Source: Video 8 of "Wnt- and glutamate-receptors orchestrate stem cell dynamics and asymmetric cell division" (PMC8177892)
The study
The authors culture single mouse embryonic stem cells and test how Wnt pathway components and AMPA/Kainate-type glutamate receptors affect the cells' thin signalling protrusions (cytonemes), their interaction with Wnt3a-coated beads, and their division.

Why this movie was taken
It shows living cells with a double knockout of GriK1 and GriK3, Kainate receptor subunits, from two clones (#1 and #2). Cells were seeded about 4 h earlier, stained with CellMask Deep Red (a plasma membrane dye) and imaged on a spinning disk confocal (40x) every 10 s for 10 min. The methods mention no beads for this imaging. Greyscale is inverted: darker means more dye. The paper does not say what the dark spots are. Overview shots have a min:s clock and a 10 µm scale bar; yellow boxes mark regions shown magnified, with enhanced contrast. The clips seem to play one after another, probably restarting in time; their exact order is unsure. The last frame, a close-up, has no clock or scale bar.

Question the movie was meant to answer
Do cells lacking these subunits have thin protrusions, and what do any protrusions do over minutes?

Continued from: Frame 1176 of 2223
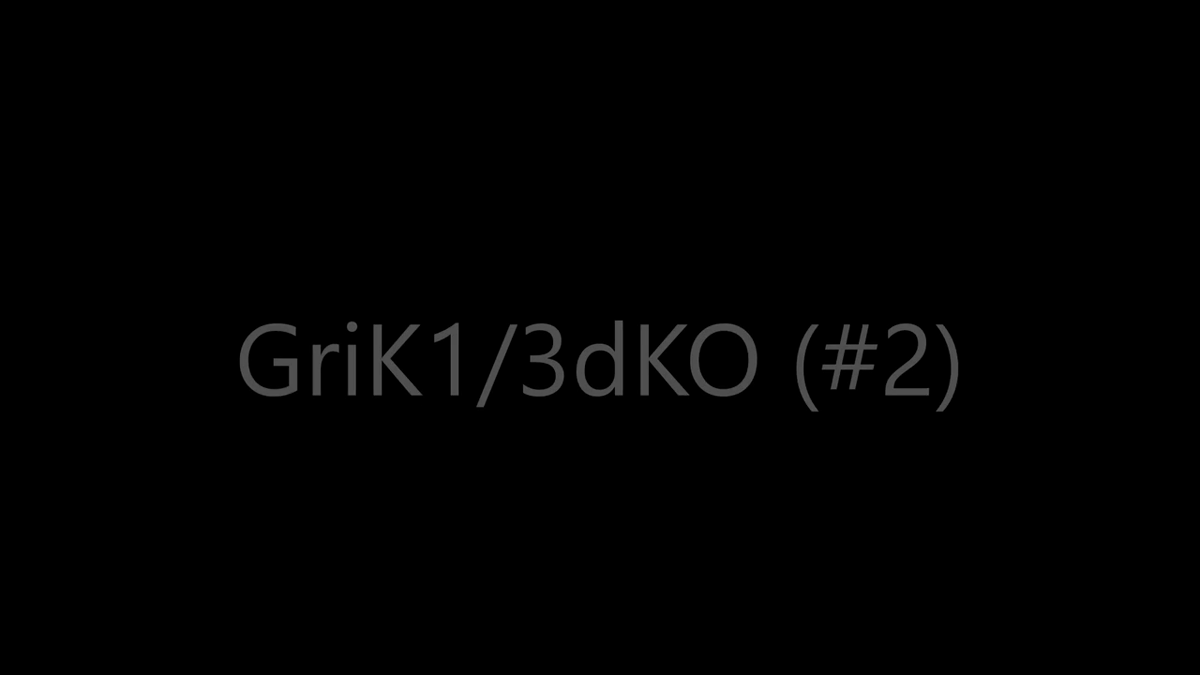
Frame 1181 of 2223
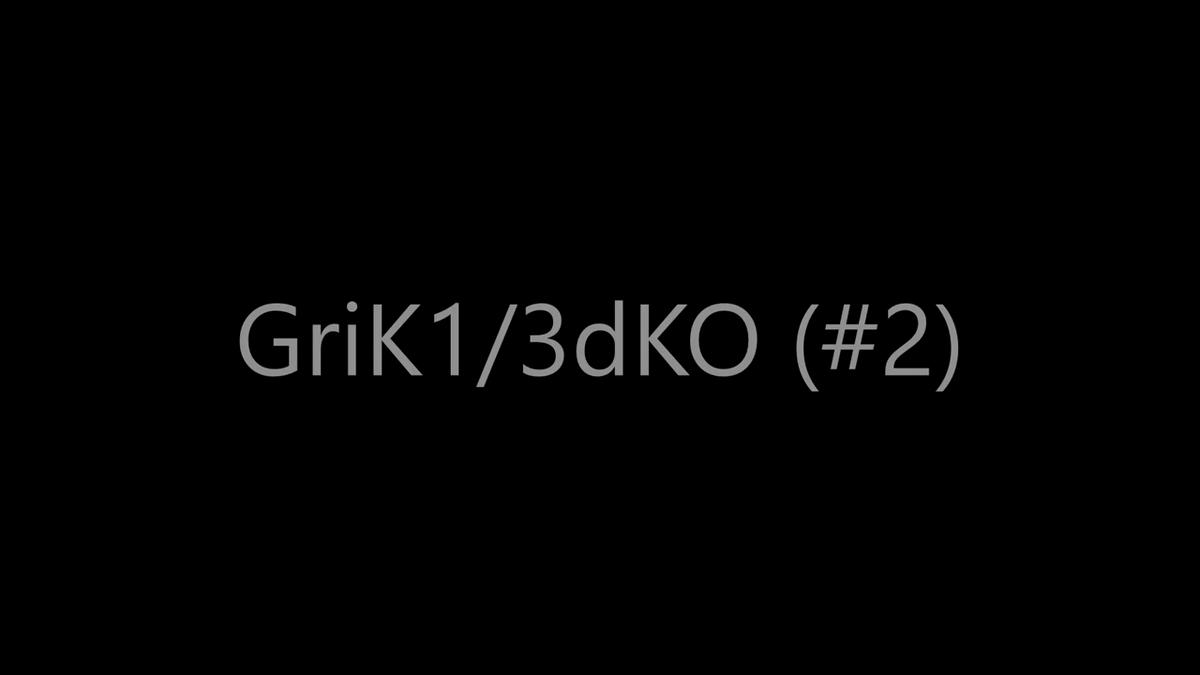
No cell is in view yet: the clone #2 title is still fading in, so these frames add no evidence about the knockout cells. The comparison stands as set out before, and whether a cell from the second clone also makes and withdraws thin protrusions remains open until it appears.

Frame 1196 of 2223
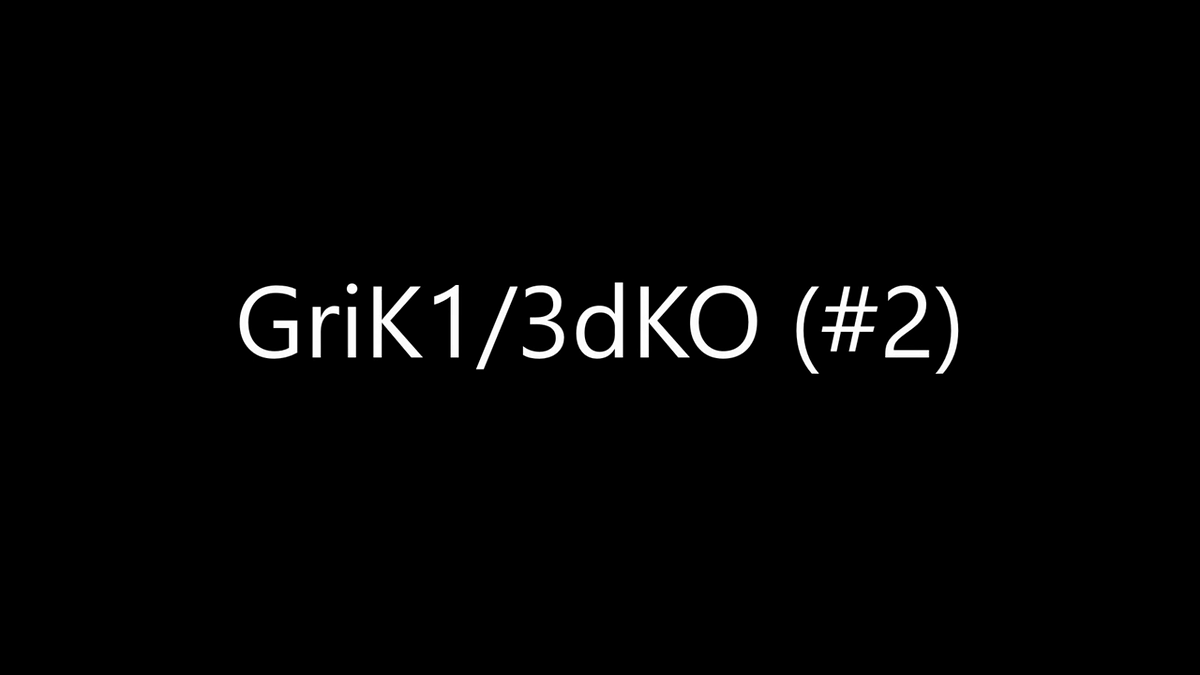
No cell from clone #2 has appeared yet; only the title is on view, so this interval says nothing new about how the double-knockout cells behave. The evidence so far still comes from one clone #1 cell, which built and withdrew thin protrusions within minutes without GriK1 and GriK3. Whether the second clone shares that ability remains untested.

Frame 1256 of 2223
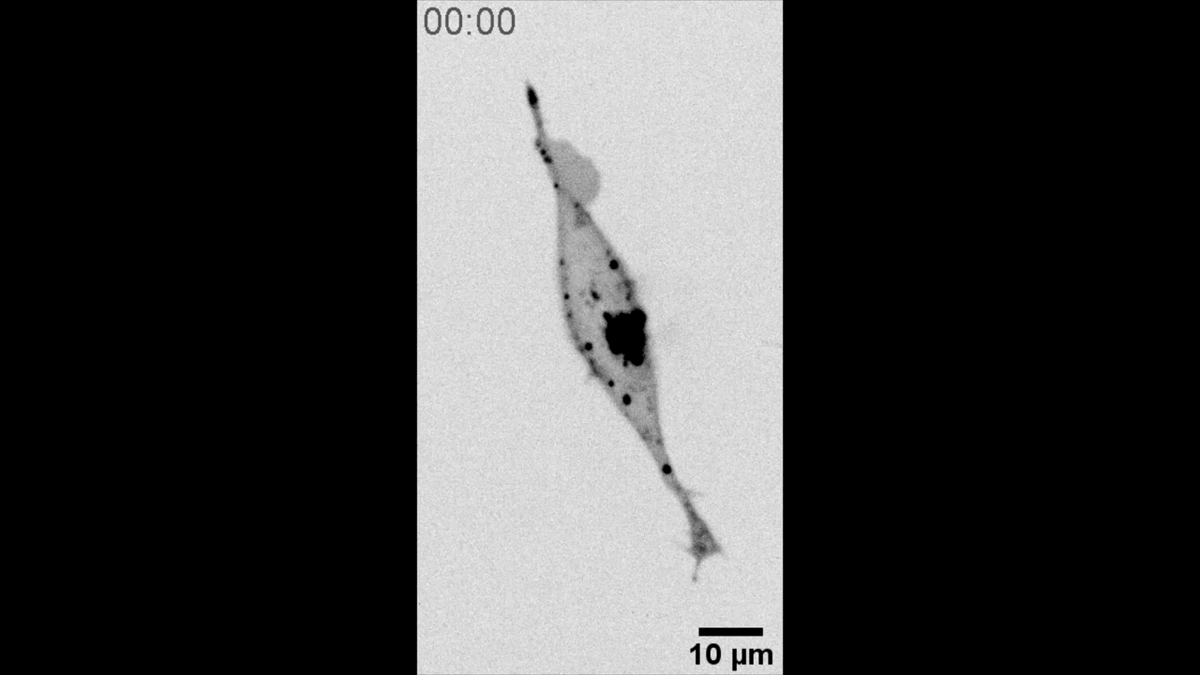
The first clone #2 cell shows that this second line can also make thin protrusions without GriK1 and GriK3. It is a spindle about 80 µm long and 12 µm across, much like the clone #1 cell, so polarised spreading is not peculiar to one line. This is only the 00:00 state, so turnover is not yet tested.

The two ends look different. One process flares into a small fan, about 5 µm wide, with several short spikes and a thread roughly 4 µm long; it is probably exploring through actin assembly. The opposite process ends in a dense, dye-rich tip with barely a spike beyond it, resembling clone #1's organelle-packed tail. On its flank sits a smooth, spot-free lobe, roughly 6 by 10 µm, which could be a flat lamella or a pressure-driven bleb. If clone #1 is a guide, this lobe may narrow into a thin process.

Most dye-rich spots, probably endosomes or lysosomes, remain in the body, including one large cluster.

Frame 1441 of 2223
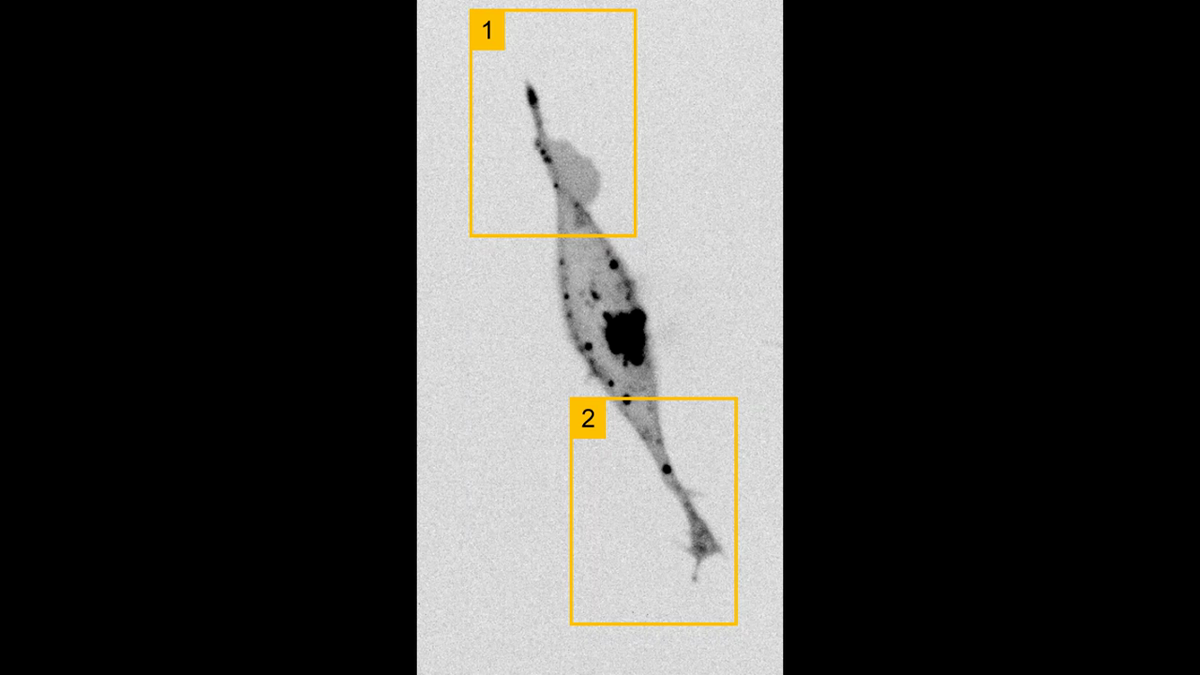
The clone #2 cell also makes and withdraws thin protrusions within minutes, so this ability without GriK1 and GriK3 is not confined to one line. Its body stays put while activity shifts between sites. The smooth lobe is gone by 01:00, leaving a nub, and a smaller, denser lobe stands in its place at 01:50, as if the membrane had curled up. Another lobe stands on the opposite flank at 03:20, and a thread about 10 µm long extends there at 05:10. The organelle-packed tip itself sends out a thread of up to 8 µm from about 02:20 to 05:00, swinging as it goes, then raises a veil at 06:40 and bears a slanting spike at 08:30. The near shoulder, meanwhile, grows a ruffle, then a branched arm.

Conversion runs both ways: at the opposite process's base, a thin arm at 05:10 gives way to a ragged sheet, then a rounded lobe, which is drawn into a blunt arm at the end. My guess that the first lobe would narrow into a process was not clearly borne out. Actin probably switches between branched and bundled growth, though blebbing could fill some lobes.

Dye-rich spots enter both processes and the central cluster briefly extends a curved arm, supporting mobile internal compartments. The current image only resets to mark close-ups.

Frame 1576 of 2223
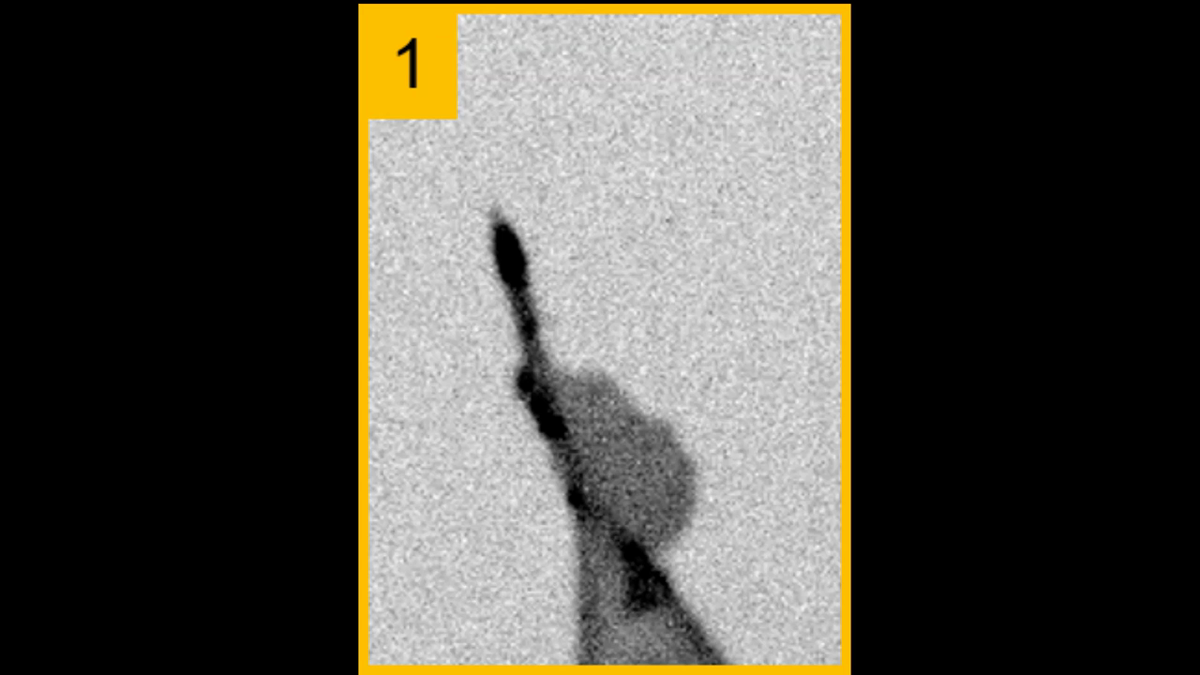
The clone #2 cell has not changed: the movie holds its starting state, then enlarges the organelle-packed process and its flank lobe. The apparent darkening comes from stretched contrast.

The close-up does help identify the lobe. It joins the process along a broad base, and its dye is fairly even right to a gently scalloped margin. A ballooning bleb would be expected to show a darker membrane rim around a paler interior in a confocal section, so this is more likely a flat lamella, pushed out by branched actin and too thin for the probable organelles, which stay in the shaft. The lobe's margin bears no clear spikes, so bundled protrusions are not evident there at this moment.

Only a short, pale point extends beyond the dense tip. At the lobe's inner base, a dark patch on the shoulder could be folded membrane or clustered compartments; movement should show whether the later ruffle arises there.

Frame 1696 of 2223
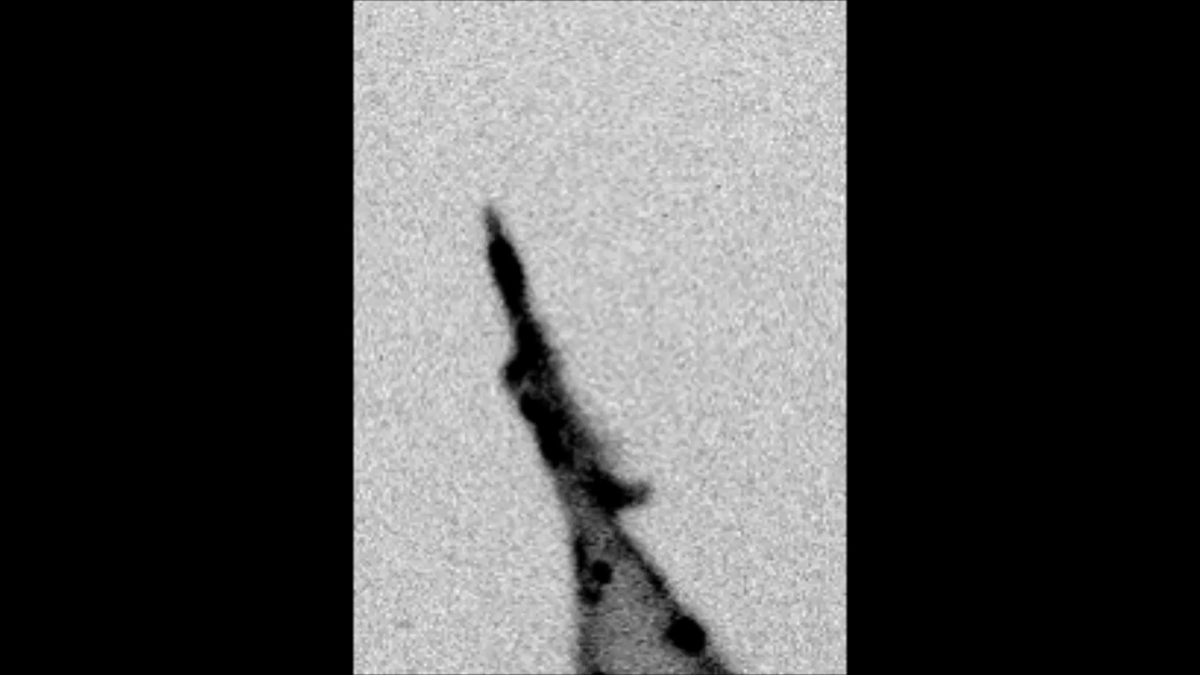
The clone #2 knockout cell withdraws its flank lamella into the process, while the process keeps its length. The broad, even sheet is still present early on, then reduced to a frayed fringe along the shaft and a dark, hooked nub about 2 µm long near the lobe's inner base. The dye darkens as the area shrinks, so the membrane is probably folding or piling up as branched actin disassembles and adhesions release, perhaps with myosin pulling. It is fast: the overview shows the lobe already gone by 01:00, so the denser lobe standing there at 01:50 formed after this withdrawal. The nub is too blunt to call a cytoneme; it could be a retraction remnant or an upturned ruffle.

The shoulder's dark patch has gone, and separate round spots now sit nearby. This favours mobile compartments over a fixed membrane fold, although the spots cannot be traced to it. No ruffle has risen there yet. The shaft holds more dark material, from arriving organelles or gathered membrane, and the pale point at the tip has lengthened slightly.

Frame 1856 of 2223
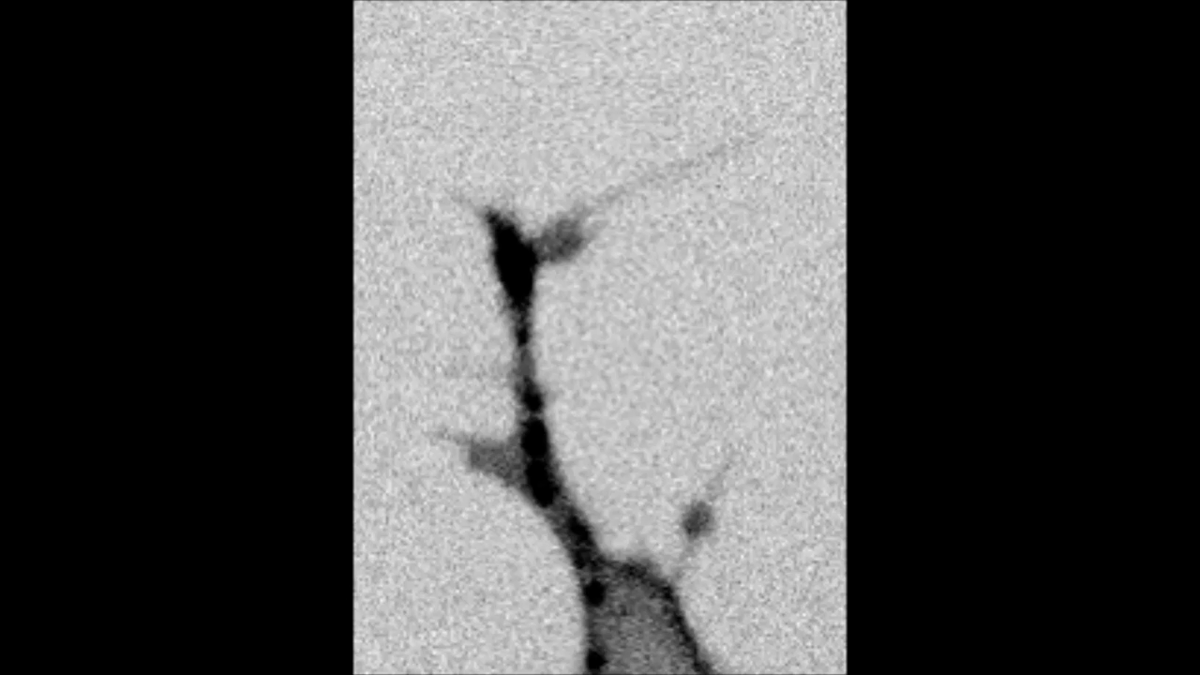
The clone #2 cell works several sites along this process at once, and sheets do give way to spikes. The old lamella's nub first curls up into a dense, rounded lobe, then sinks into the shoulder. A spike on the opposite flank widens into a lobe. From early on, the organelle-packed tip itself sends out a thread up to 8 µm long that sways for about three minutes before it is lost, with a shorter one on the flank below. So dense packing does not stop a tip from probing.

A rounded lobe on the shoulder is replaced by a tapering arm, while a straight thread, roughly 10 µm long, crosses out of view from the opposite flank and is soon gone; it is the overview's 05:10 thread. A triangular veil then unfurls beside the tip, collapses into a slanting spike that swings round, and leaves a small lobe with a faint thread about 10 µm long. Branched actin probably disassembles while bundles remain.

The shoulder arm thins into a faint stalk carrying a bulb, probably as retracting membrane or cytoplasm pools; the fading link could be out of focus rather than severed. The process's tip stays put, but its shaft thins into beads and its base recedes toward the body, so the process lengthens from behind, perhaps under tension.

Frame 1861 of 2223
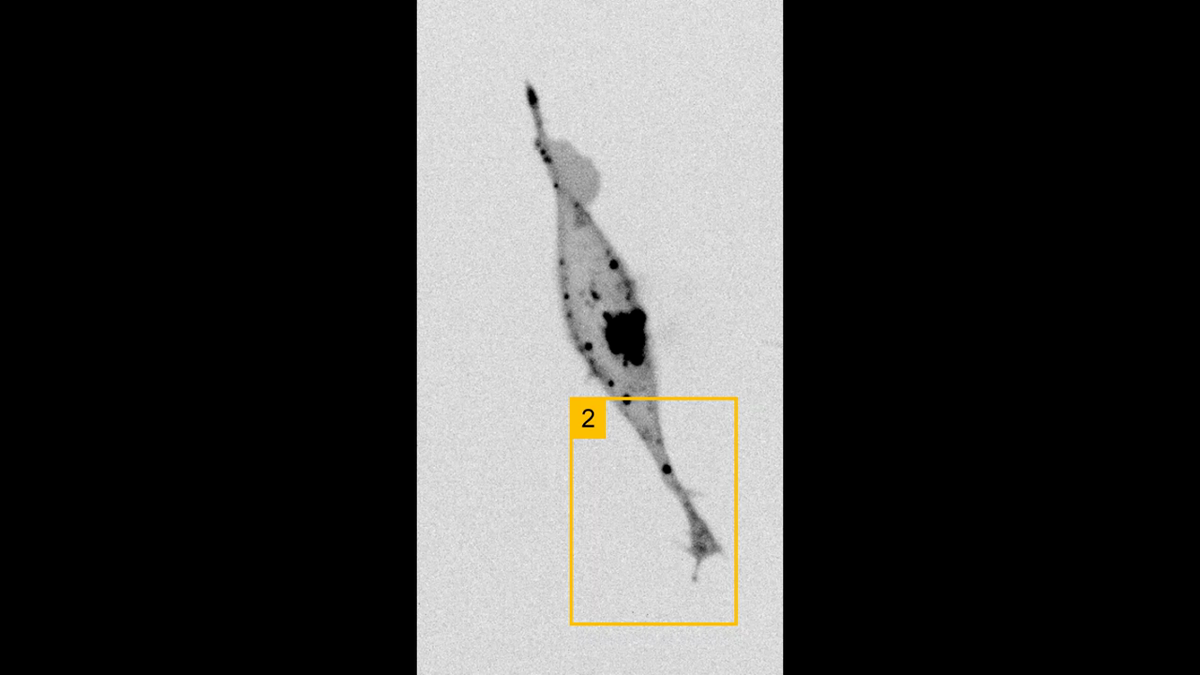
The clone #2 cell has not regrown its lamella or drawn in its threads: the movie has returned to its starting state to mark the opposite process for a close-up, so no biological change occurred in this interval.

At this moment the two ends differ in a useful way. The marked process holds one large dye-rich spot at its neck, and its terminal fan is evenly grey with only small specks, yet the fan already bears several short spikes and the 4 µm thread. A fine whisker, perhaps 2-3 µm long, also leaves the shaft behind the fan. The organelle-packed end, by contrast, has barely a point. Dense packing with probable endosomes or lysosomes is therefore not needed for this knockout cell to make spikes, which weakens the idea that organelle arrival triggers them, though smaller vesicles could still contribute.

The close-up can test whether the fan's spikes lengthen or fold together, and whether the whisker precedes the thin arm seen near this process's base at 05:10.

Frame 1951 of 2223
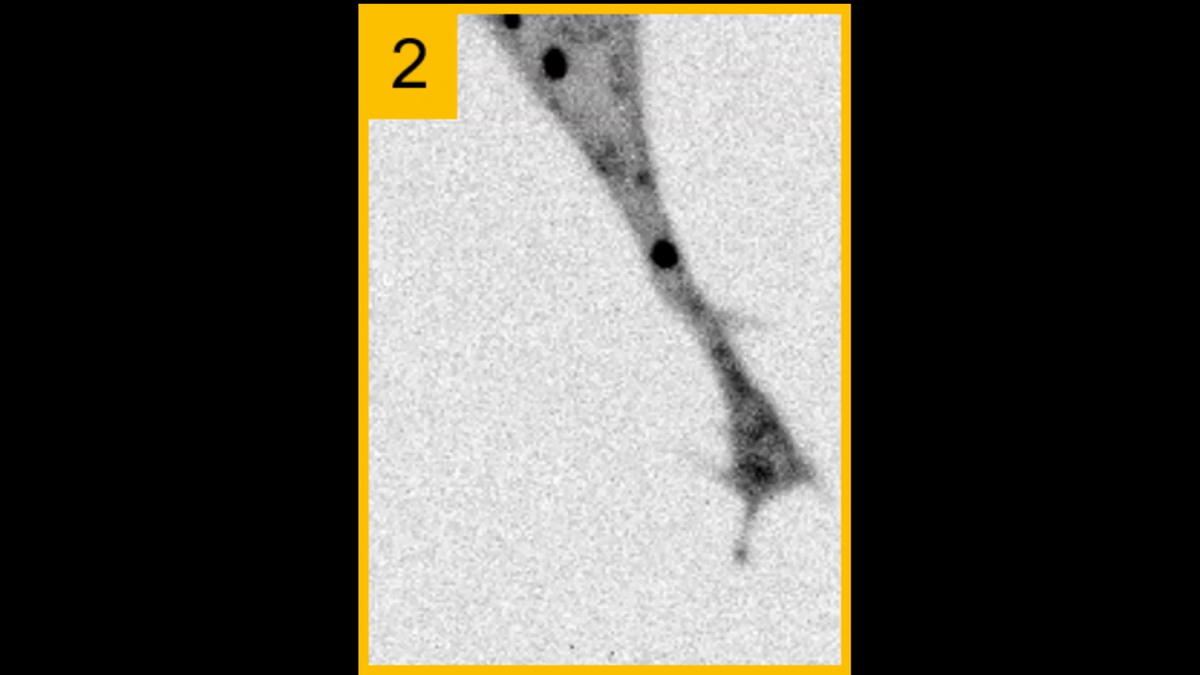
The clone #2 cell has not changed: this is its starting state enlarged, and the stretched contrast accounts for the apparent darkening.

The enlargement shows that this knockout cell's fan is probing in several directions at once. A thread about 4 µm long ends in a small knob, a fainter spike of similar reach leaves one side, and the opposite corner draws out to a fine point. Bundled actin probably supports each of them, while the knob could be pooled membrane, a small vesicle or a tip bending out of focus. The whisker on the shaft has a broad, hazy base, so it may be a narrow fold of membrane rather than a single filopodium.

I called the fan evenly grey, but it is mottled, with its darkest patch beside the base of the knobbed thread. Small vesicles or folded membrane could therefore be supplying the spikes, even though the large dye-rich spot remains back at the neck.

